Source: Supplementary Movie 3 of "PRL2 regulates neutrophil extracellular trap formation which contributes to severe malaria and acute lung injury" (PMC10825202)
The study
The authors use mice lacking PRL2, and neutrophils isolated from them, to ask what this phosphatase does in malaria, in lung injury and in the release of neutrophil extracellular traps (NETs, extracellular strands of DNA with histones and granule proteins).

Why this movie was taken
To watch both genotypes side by side in one dish. Mouse bone marrow neutrophils, wild type (no red label, grey/white) and PRL2-deficient (TdTomato, red), were mixed in equal amounts and stimulated with PMA, a known NET inducer. Sytox Green (green), a DNA dye that does not enter intact cells, was added just before imaging to show extracellular DNA. Single-panel confocal view, 20x objective, with fluorescence over a grey transmitted-light image; one image every 1.5 min for about 30 min at 37 °C. The figure legend gives 5 h of PMA; how the printed clock relates to PMA addition is not stated. Boxes drawn by the authors mark selected wild-type (black) and PRL2-deficient (white) cells. Scale bar 25 µm.

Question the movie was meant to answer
How do neutrophils with and without PRL2 behave over time after PMA, and do they differ in release of DNA?

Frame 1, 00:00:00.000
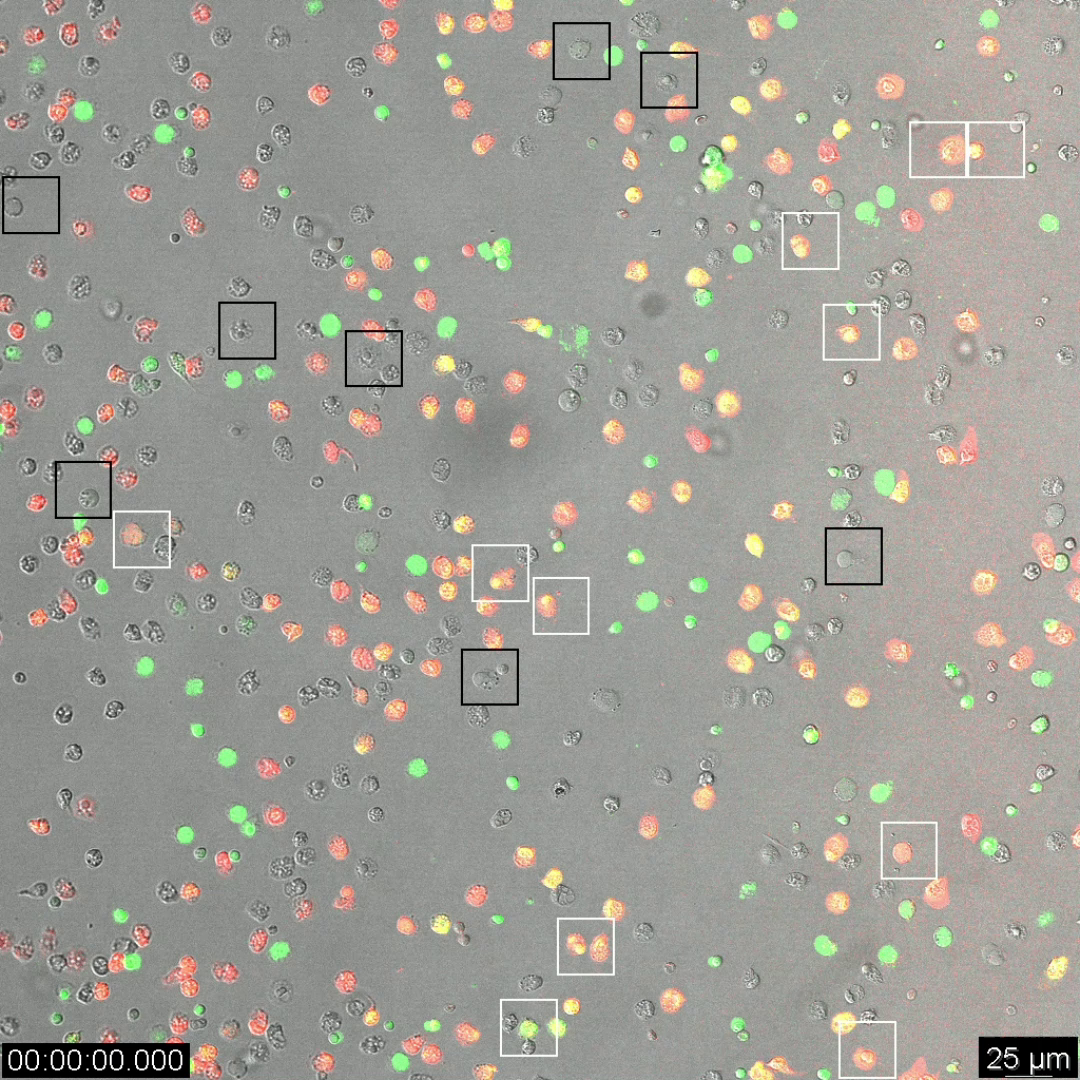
Mouse bone marrow neutrophils of two genotypes share this dish, so wild-type and TdTomato-marked PRL2-deficient cells meet the same PMA. In neutrophils generally, PMA activates protein kinase C and, through it, the NADPH oxidase. The resulting oxidants, with granule proteases and histone modification, help loosen chromatin; the nucleus loses its lobes, its envelope breaks, and DNA escapes once the plasma membrane ruptures. The experiment asks whether losing PRL2 changes how often, how fast or in what form this happens.

The population is already at mixed stages. Many cells of both genotypes remain Sytox-negative or faint, with textured interiors and intact outlines, and a few have drawn-out tails that suggest polarity or adhesion. Several boxed wild-type cells look pale and smooth, perhaps from nuclear swelling and loss of granule structure before rupture. Scattered cells are brightly Sytox-positive: small compact ones could be ordinary dead cells, larger round ones probably hold swollen chromatin, and a few ragged patches look like DNA already spread outside.

Sytox entry alone therefore reports a leaky membrane, not a NET. Nor does missing TdTomato prove a bright cell is wild type, since a ruptured mutant could lose that protein. Mixed signal in TdTomato cells, stronger across one side of the field, may partly be uneven detection or spectral overlap.

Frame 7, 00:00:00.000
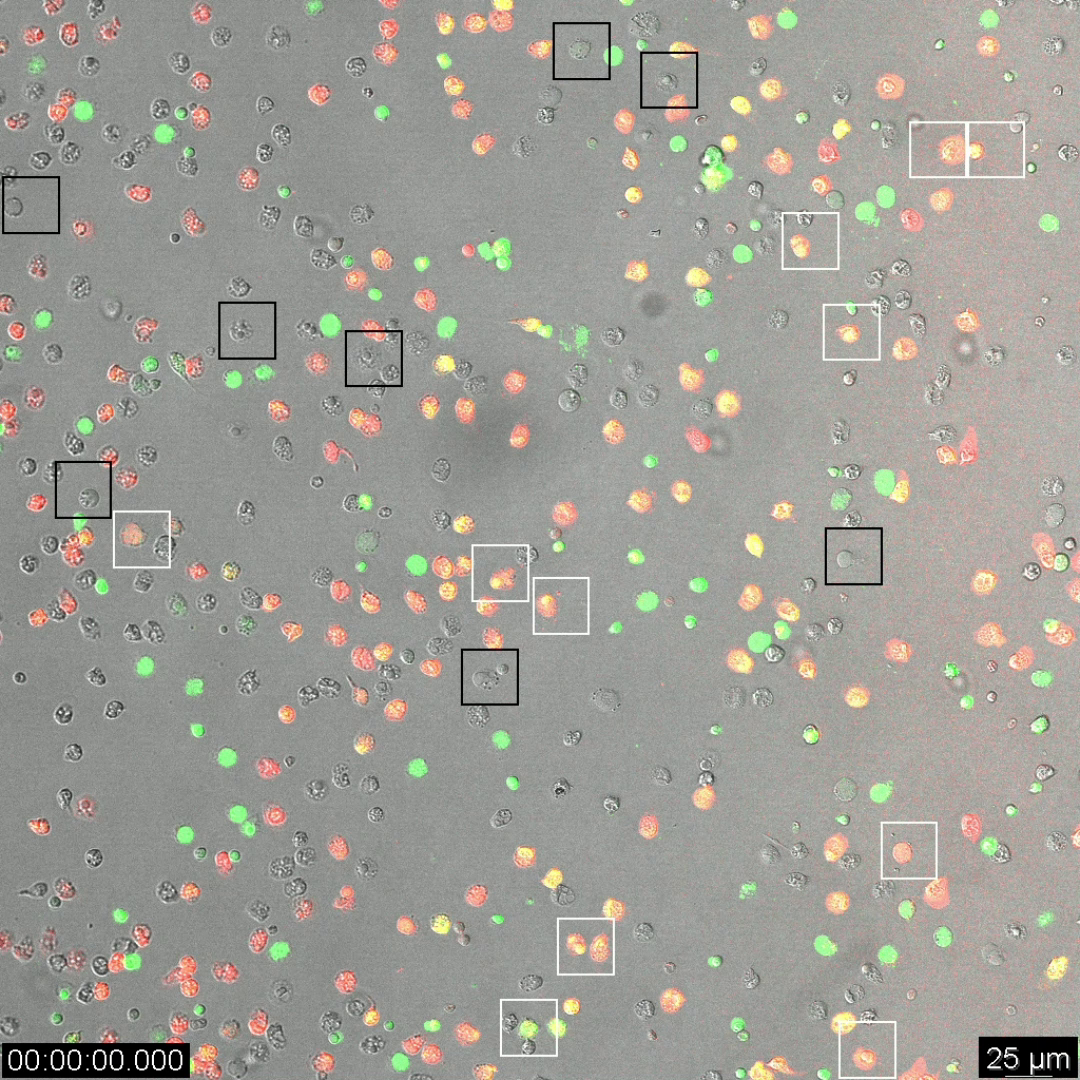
The neutrophils have not visibly changed, and the clock still reads zero, so this appears to be the same time point held on screen. The unchanged outlines, Sytox signal and TdTomato signal therefore say nothing about whether either genotype is stable under PMA.

The starting state still matters for what follows. The boxed wild-type cells are largely Sytox-negative, so their membranes still exclude the dye and any later rise would mark rupture within the movie. Most boxed PRL2-deficient cells retain TdTomato but already carry some mixed signal, which makes a small Sytox rise harder to read in them. One mutant box near the lower edge already holds strongly Sytox-positive material, so some membrane failure there came before the recording. The authors chose these cells, so their fates can illustrate behaviours but cannot give the frequency of NET release in each genotype.

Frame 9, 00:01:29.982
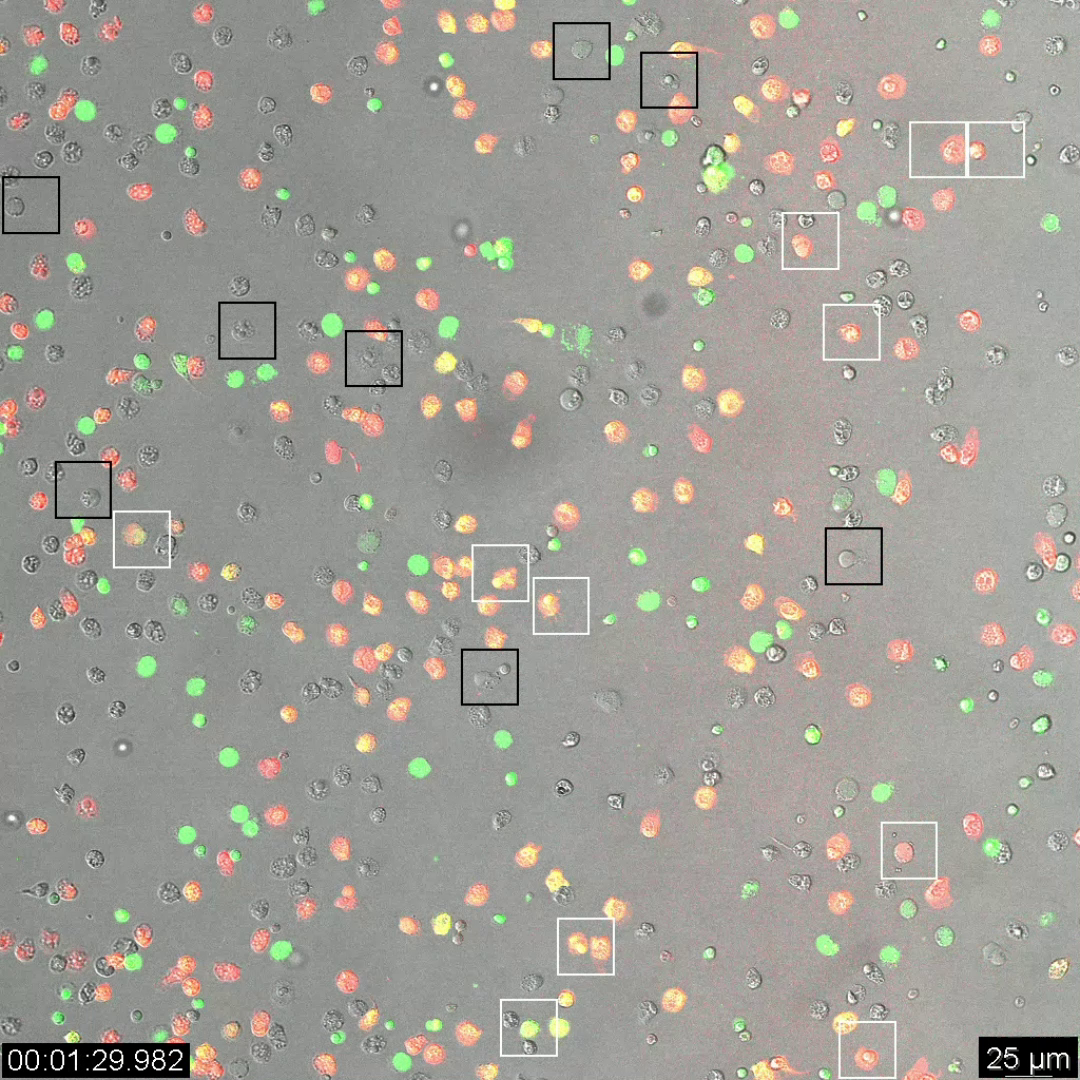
One PRL2-deficient neutrophil is losing its membrane barrier. The boxed TdTomato cell toward the left was mostly TdTomato-positive and now has a clear Sytox rise within one 1.5-min interval, while staying rounded and keeping some TdTomato. Dye has probably entered through a leaky plasma membrane and bound chromatin still inside the cell, so this is permeabilisation, with no DNA seen spreading outside yet. It also shows that loss of PRL2 does not stop every cell from reaching this stage.

The boxed wild-type neutrophils still exclude Sytox, though several remain pale and smooth, and the uppermost looks smoother than before, perhaps as its granules and nuclear structure break down ahead of rupture. Outside the boxes, a faintly stained cell near the upper left corner brightens, consistent with continuing dye entry.

Many TdTomato cells on the opposite side lose mixed signal together as the background shifts, which supports a detection artefact rather than shared recovery.

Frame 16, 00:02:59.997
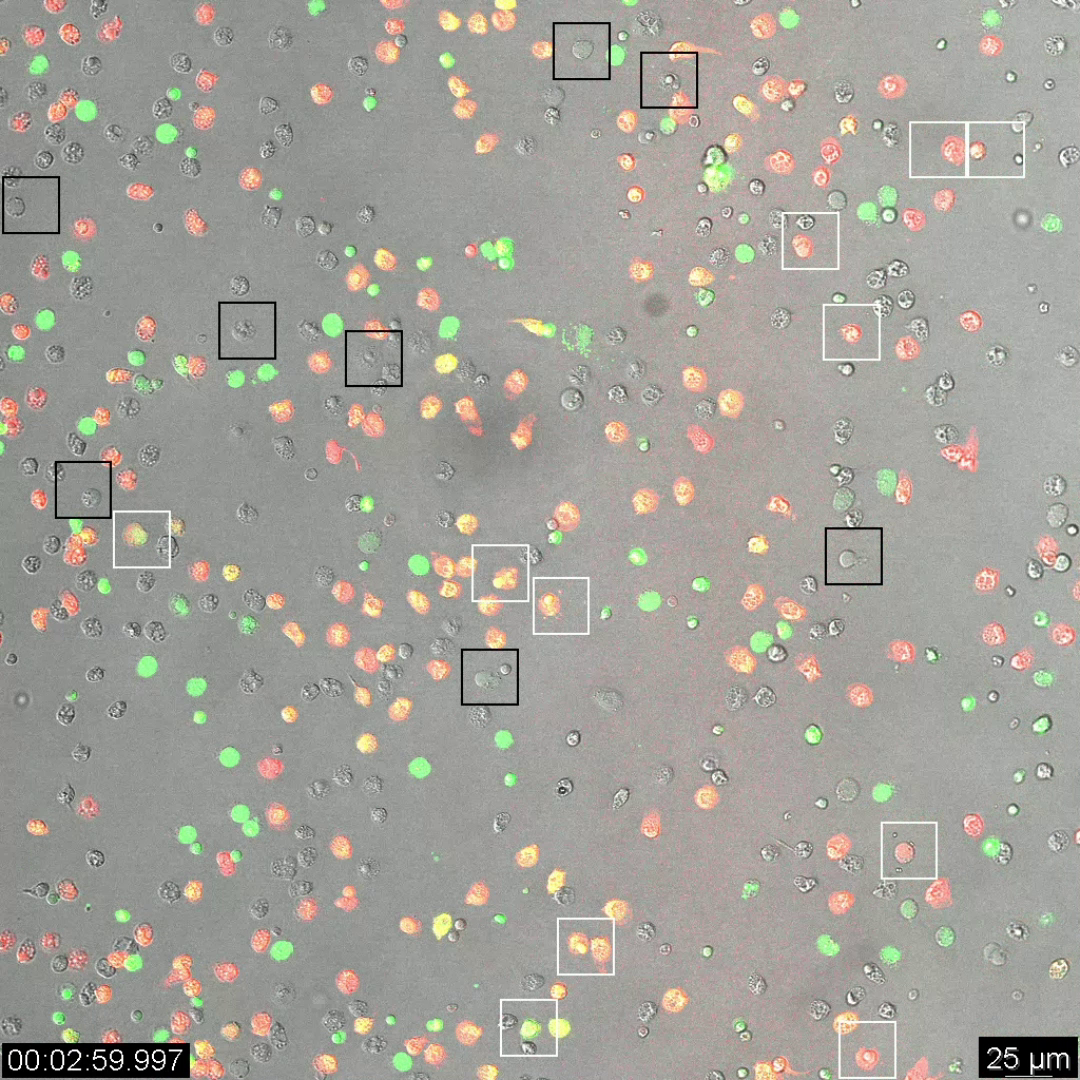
Membrane failure advances slowly here, one cell at a time. The PRL2-deficient neutrophil that began admitting dye in the last interval now shows more Sytox signal over part of its body and keeps some TdTomato. That fits dye still reaching chromatin inside a leaky but intact-looking cell, with no DNA visible outside it. The pale wild-type cell boxed below the centre takes on a faint Sytox tint, possibly its first leakage, though the change is small enough to need confirmation. The other boxed wild-type cells remain smooth and largely dye-excluding.

Not every cell is on this path: several TdTomato cells change shape, and one above the centre goes from rounded to drawn out. Such remodelling suggests they still control their actin cytoskeleton, which in other studies of NET release is dismantled before rupture. The ragged Sytox-positive patch near the centre hardly changes, as expected if its DNA was released earlier and is stuck to the dish.

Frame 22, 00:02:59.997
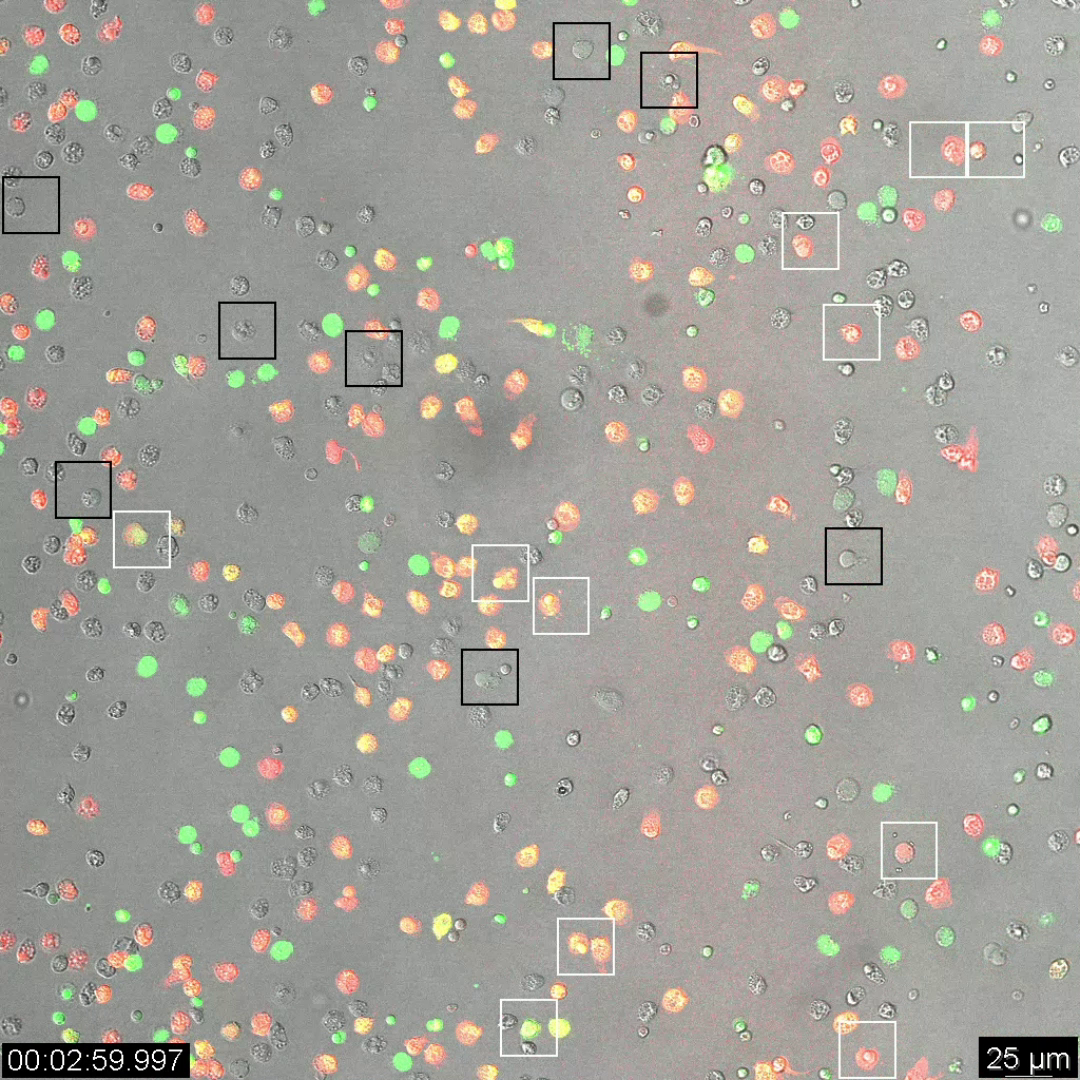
The neutrophils have not visibly changed, and the clock has not advanced. This is the 3-min time point held on screen, so it gives no evidence that either genotype is stable, and the faint Sytox tint in the lower boxed wild-type cell remains unconfirmed.

The held view does show how differently cells that look similarly advanced can stand with respect to their membranes. The boxed wild-type cell right of centre has a pale, smooth, rounded body with a small protrusion beside it, yet it still excludes Sytox. That protrusion could be a membrane bleb, a retained tail or adjacent debris. Just above it, a rounded cell without visible TdTomato is dimly Sytox-positive, and the neighbour beyond that is brighter. These may be successive degrees of dye access to decondensed chromatin, which would place loss of internal texture before membrane failure, but they are different cells, and only following one through both steps can establish that order.

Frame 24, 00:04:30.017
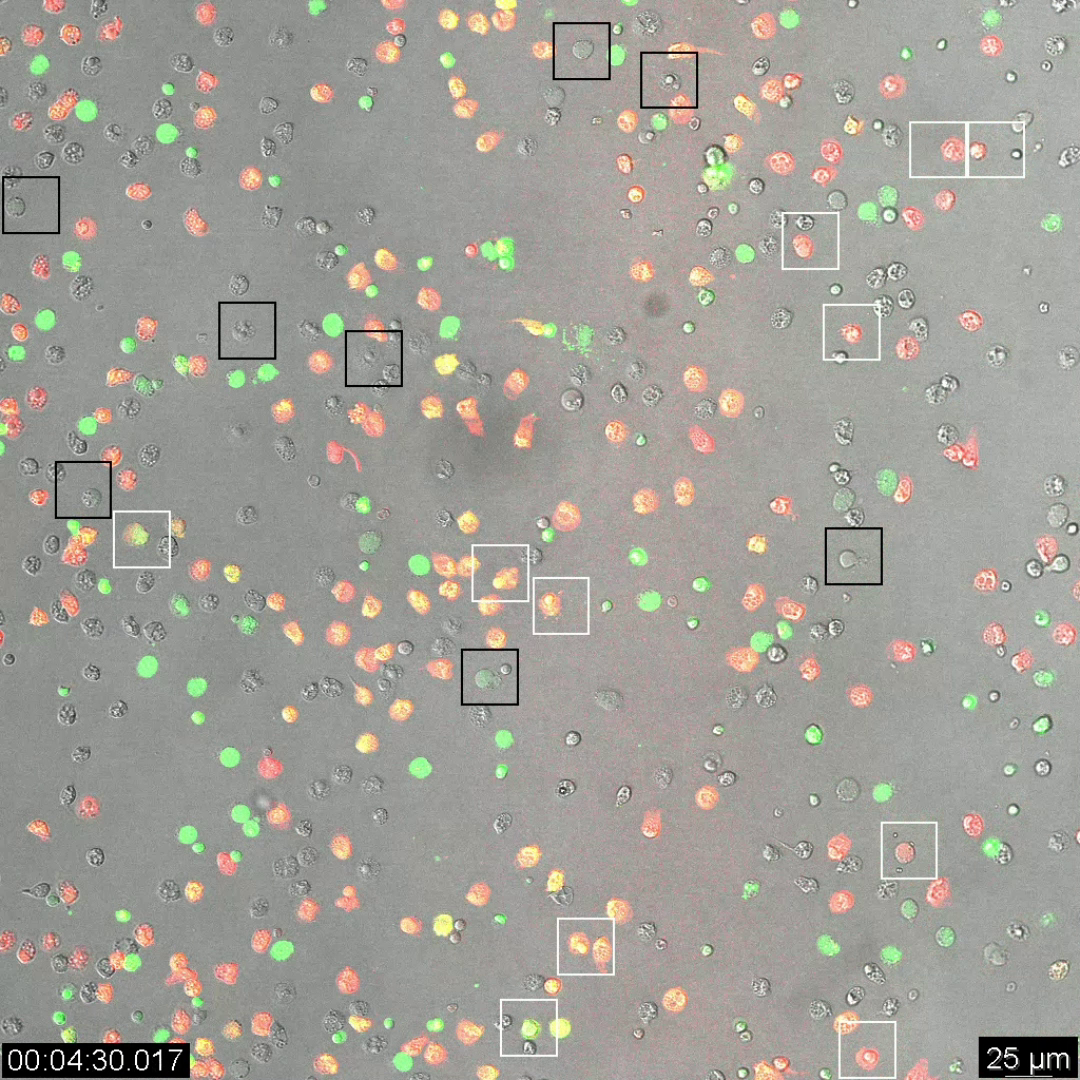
The boxed wild-type neutrophil below the centre is now losing its membrane barrier: the faint Sytox tint of the last interval has become a clear, still dim signal, so that first leakage was real. This cell was already pale and smooth while it excluded the dye, so here, within a single cell, loss of internal texture came before permeabilisation. Sytox spreads across most of the rounded body instead of picking out nuclear lobes, which suggests that chromatin had already decondensed and mixed with the cytoplasm. The gradual rise probably reflects dye entering through limited leaks. No DNA is seen spreading outside.

Smoothness does not set a fixed delay, because the similarly pale wild-type cell right of centre still excludes Sytox. The leaky PRL2-deficient cell on the left keeps its Sytox signal and some TdTomato without dispersing. In the boxed mutant pair near the lower edge, one cell becomes more elongated, so it probably still has a working cytoskeleton. Both genotypes now have a cell seen becoming permeable, too few to compare rates.

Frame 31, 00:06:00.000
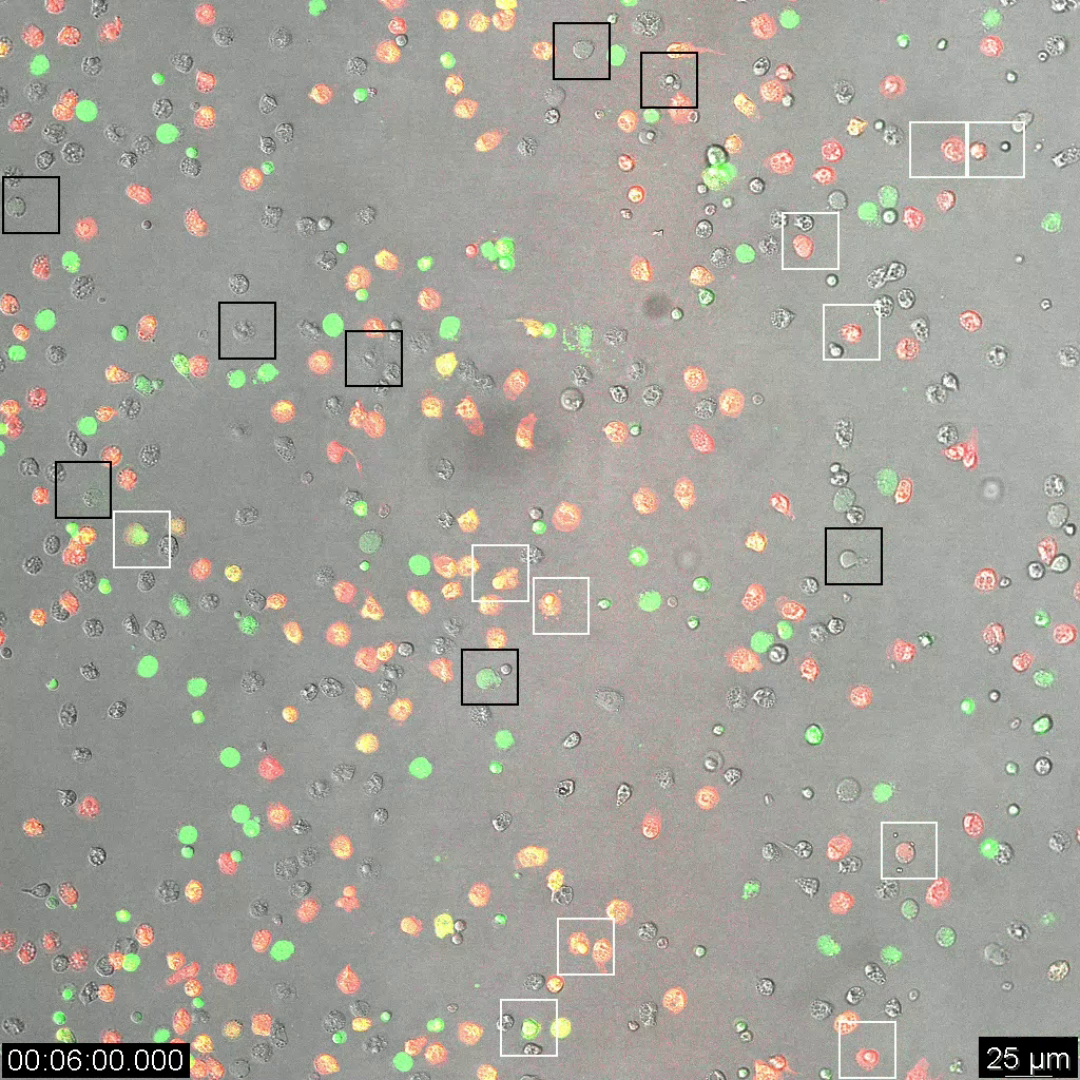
Chromatin in the boxed wild-type neutrophil below the centre is becoming more accessible to Sytox: its signal is clearly brighter and still fills a rounded body, so dye is building up over minutes through a leaky membrane, with no DNA cloud outside. A second boxed wild-type cell, beside the permeable mutant on the left, now has a faint, patchy Sytox tint, probably its first leakage. The smooth wild-type cell right of centre still excludes dye.

The leaky PRL2-deficient cell on the left now looks more Sytox-dominated, with less visible TdTomato. Soluble protein may be escaping through its damaged membrane, although stronger Sytox could also mask it.

Another boxed mutant, toward the upper right, looks smoother and more uniform while remaining Sytox-negative. This may be the same loss of internal texture seen before leakage in the wild-type cell, but a focus change could mimic it. In the lower mutant pair, the elongated cell has shortened again, consistent with active cytoskeletal remodelling.

